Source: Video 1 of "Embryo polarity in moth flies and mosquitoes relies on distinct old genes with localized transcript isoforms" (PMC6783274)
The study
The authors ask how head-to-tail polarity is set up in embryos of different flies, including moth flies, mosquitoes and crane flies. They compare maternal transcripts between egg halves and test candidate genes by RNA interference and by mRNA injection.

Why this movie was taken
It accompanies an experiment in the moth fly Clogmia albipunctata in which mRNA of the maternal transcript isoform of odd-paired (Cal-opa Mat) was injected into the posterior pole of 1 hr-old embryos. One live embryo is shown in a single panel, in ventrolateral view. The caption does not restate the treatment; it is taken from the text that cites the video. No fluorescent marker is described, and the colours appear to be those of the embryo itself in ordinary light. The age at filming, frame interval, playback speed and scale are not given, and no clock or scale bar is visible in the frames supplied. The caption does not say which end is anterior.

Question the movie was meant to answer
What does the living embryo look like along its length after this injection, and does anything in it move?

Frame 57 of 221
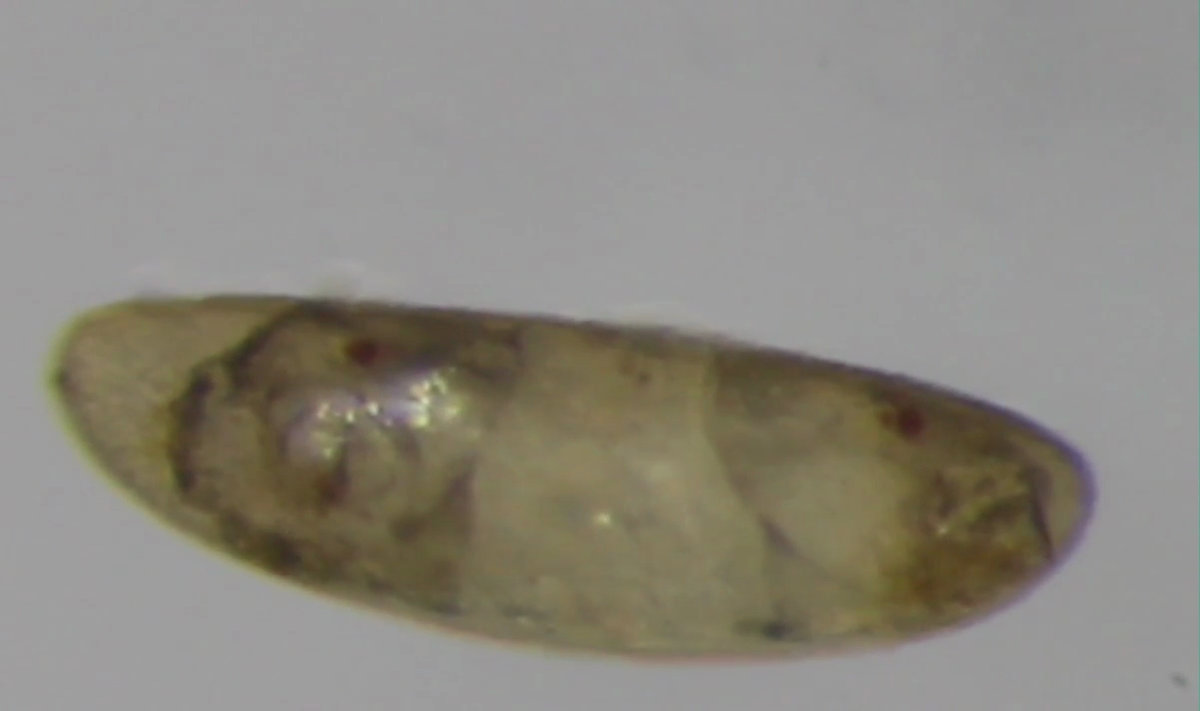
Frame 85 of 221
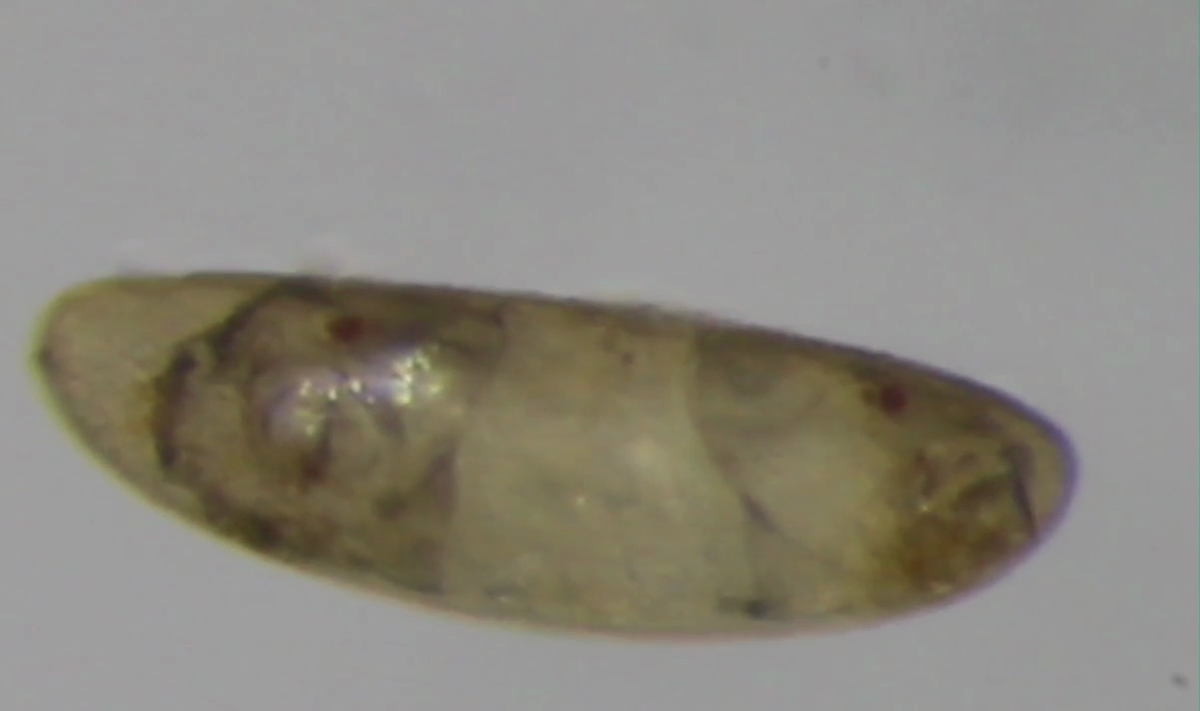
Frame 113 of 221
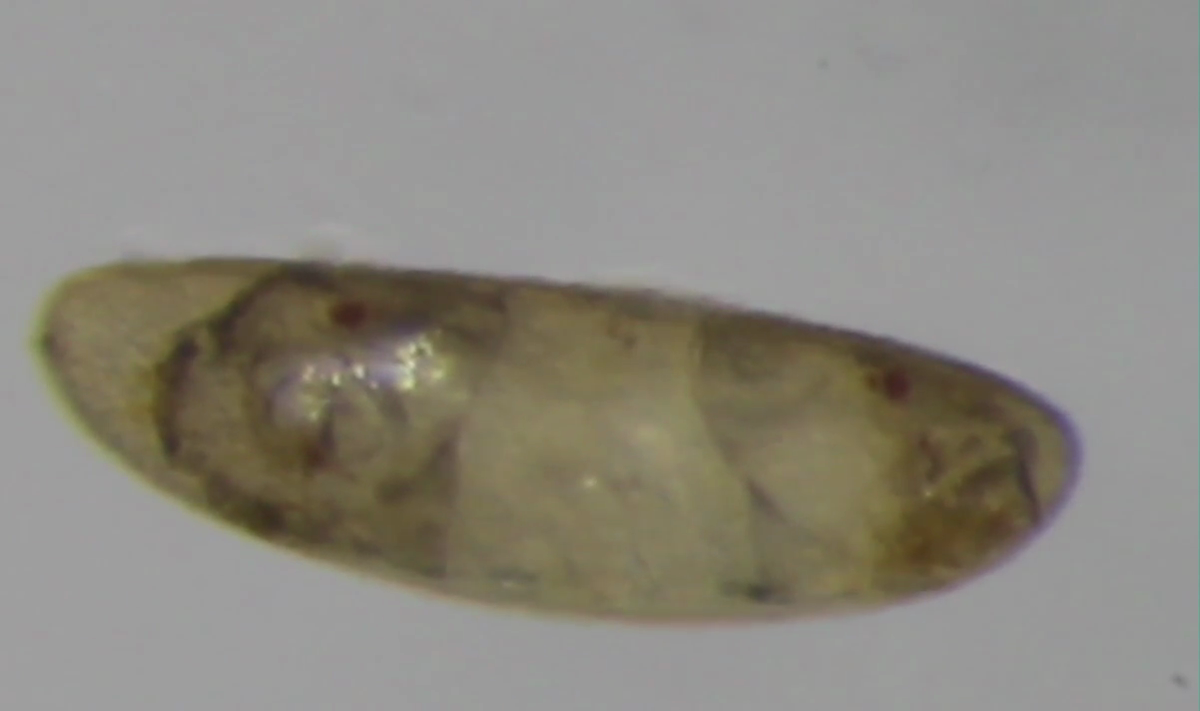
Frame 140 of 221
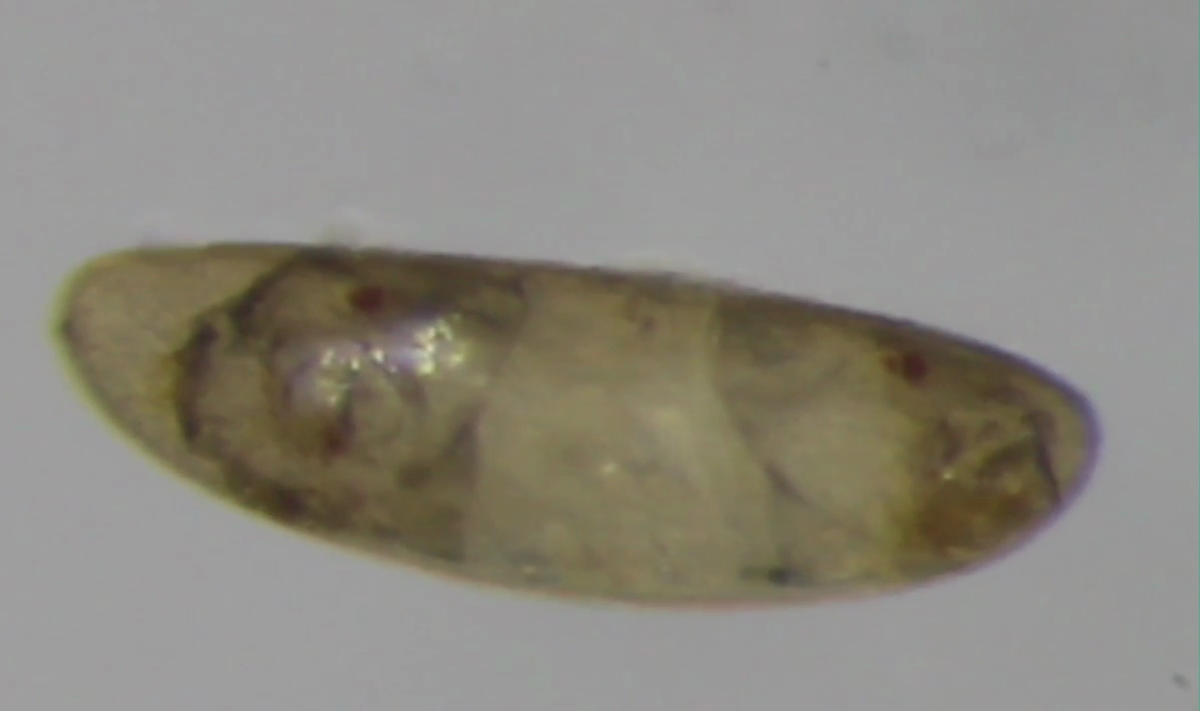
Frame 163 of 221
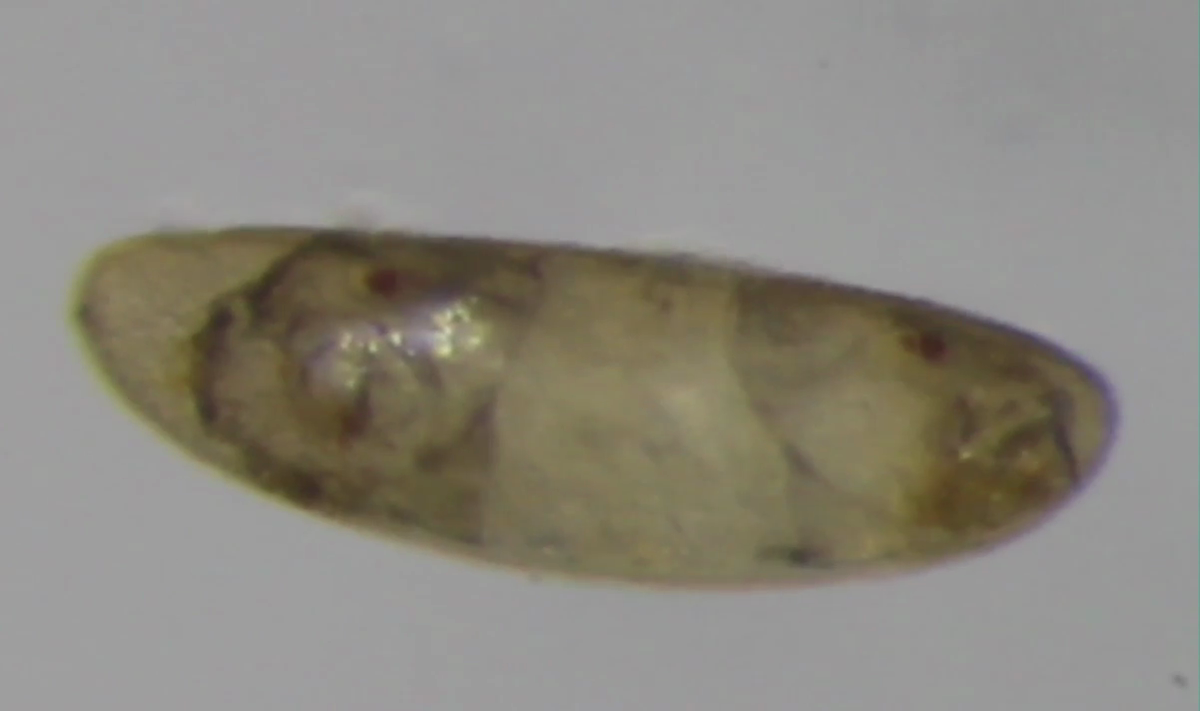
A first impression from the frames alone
The two heads move on separate schedules and at very different rates. The notes list about eight larger pulls in one head and two clear strokes in the other (about frames 49-57 and 199-206), starting at different times. Strong pulls such as frames 126-132 leave the other head still. This argues against pressure passed along the egg and suggests each head has its own drive. The drive could be separate brains or motor centres, or muscle twitching without nerves. Known from fruit flies: early embryonic movement is muscle-driven and later patterned by nerves. The lower rate in one head could mean delayed development, poorer innervation, or simply an ectopic head.

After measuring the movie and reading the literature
Two heads of one embryo move without lockstep
In one moth fly embryo made to grow a head at each end, tissue in one head pulled back eight times and a patch in the other head made three brief strokes, with no fixed timing between them, but three strokes are too few to prove that the heads are independent.

What cannot be tested comes first: one embryo, one clip, three strokes in one head. Nerves, muscle identity and the ectopic end are not visible, and there is no control movie.

A moth fly embryo given odd-paired mRNA at its rear pole grows a head at each end. After holding the eggshell still, strong motion in the heads sits in two places: amber tissue of the right, pole-filling head and a dark knob on the lower edge of the left head. The right tissue is drawn towards mid-egg eight times, about every 25 frames. The left knob makes two full strokes of about 11 px, at frames 49-57 and 199-206, almost identical in shape, and a half-size one at 165-168 that the first reader missed.

The heads are not in lockstep. Seven of eight right pulls peak without a left stroke. Averaged over all eight pulls, the left knob moves -0.08 px, in a test that would have found 0.4 px. Cross-correlation and onset gaps are no better than chance. So pressure passed along the egg does not explain an 11 px stroke.

Other counts and measurements pull the other way. Two of three left strokes overlap a right pull, one starting just before it and one just after; only one falls in a right-quiet period. Shifts below 1 px reach the middle of the embryo, and perhaps the opposite head, at event times. Some of these are no larger than the registration error, but weak passive spread is likely. A loose or intermittent shared drive stays possible, at about one in four.

The claim about rate is weak. Eight against three gives p = 0.23, and both counts change with threshold. The moving parts may also differ: one makes plateau strokes, the other ramps. Their directions, however, are roughly mirror-like, which does not support different organs. Glare hides part of the left head. Nothing here shows that one head is delayed or poorly innervated.

Clogmia contractions begin about seven hours before hatching, and larval feeding rhythms in fruit flies are generated within the head, so local drive in each head is what one would expect. The source paper describes the heads' anatomy; I found nothing on their movement, and no search found paired traces from a double-head insect. What is left as new is the timing itself, in one embryo. Longer films of several embryos with wild-type controls, identified muscles and blocked neural activity would decide it.

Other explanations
1. Pressure or passive transmission as the cause of the other head's strokes: about 5%. Right pulls leave the left knob at -0.08 px, detection limit 0.2-0.4 px. Weak passive spread, under 1 px, probably does occur but is far below an 11 px stroke.
2. Drift, roll or registration artefact as the cause of the main events: about 2%. Shell regions move 0.07-0.27 px at event times. It may explain cross-head shifts of about 0.3 px.
3. Different organs compared (gut or pharynx on the right, mouthpart or body-wall muscle on the left): about 40%, can be true together with the best reading. For: plateau strokes against ramped pulls. Against: directions are roughly mirror-like, both inward towards mid-egg and away from the lower edge, so my first argument from direction was wrong.
4. Shared drive that is loose, intermittent or at variable lag: about 25%. 2 of 3 left strokes overlap right pulls, but the offsets are -2.4 and +1.8 frames, opposite in sign, and gaps match chance (p = 0.50). Power is low.
5. Glare hides more movement in the left head: about 20%. A specular patch covers its upper part and would pin flow there to near zero.

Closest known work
Nearest: PMC3883683 (opened, passages), the Clogmia staging scheme: contractions begin about 7 h before hatching in normal embryos. Same species; single-headed, no within-head timing in the passages read. Left as new: measured movement timing of two heads in one double-head embryo (n = 1).
PMC6783274 (opened): same embryo; anatomy of the double head, movement not described.
PMC11175612 (opened, passages): fly embryo movement goes from disorganised and neuron-independent to rhythmic and neuron-dependent. Similar contrast; normal embryos, whole-embryo traces.
PMC4529123 (opened, passages): larval feeding rhythms are generated in the subesophageal zone, so one generator per head is expected; no duplicated heads.
PMC13446688 (opened, passages): later Clogmia paper; mentions the phenotype, no movement found.
PMC5469732 (opened): double-headed planarian; passages returned nothing on the two heads' movements.
Seven searches (19, 24, 25, 26, 32, 33, 34) found no paired movement traces from a double-head insect. Older chironomid and dicephalic work is poorly covered.

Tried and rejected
Block tracking on a 32 px grid: too little texture. The flickering bright dot as a pressure reporter: follows neither head (r = -0.11 each). 'Exactly two left strokes': rejected, there are three at thresholds 1.5-3 px. The 165-168 stroke as a coupled event: not excluded; comparable right pulls (133, 44, 70) have no simultaneous left stroke. A rate difference from plain counts: not significant, and the renewal model that makes it so assumes the left is as regular as the right. 'Movement strictly confined to one head': withdrawn after the region test. Opposed directions as evidence for different organs: withdrawn, they are roughly mirror-like.

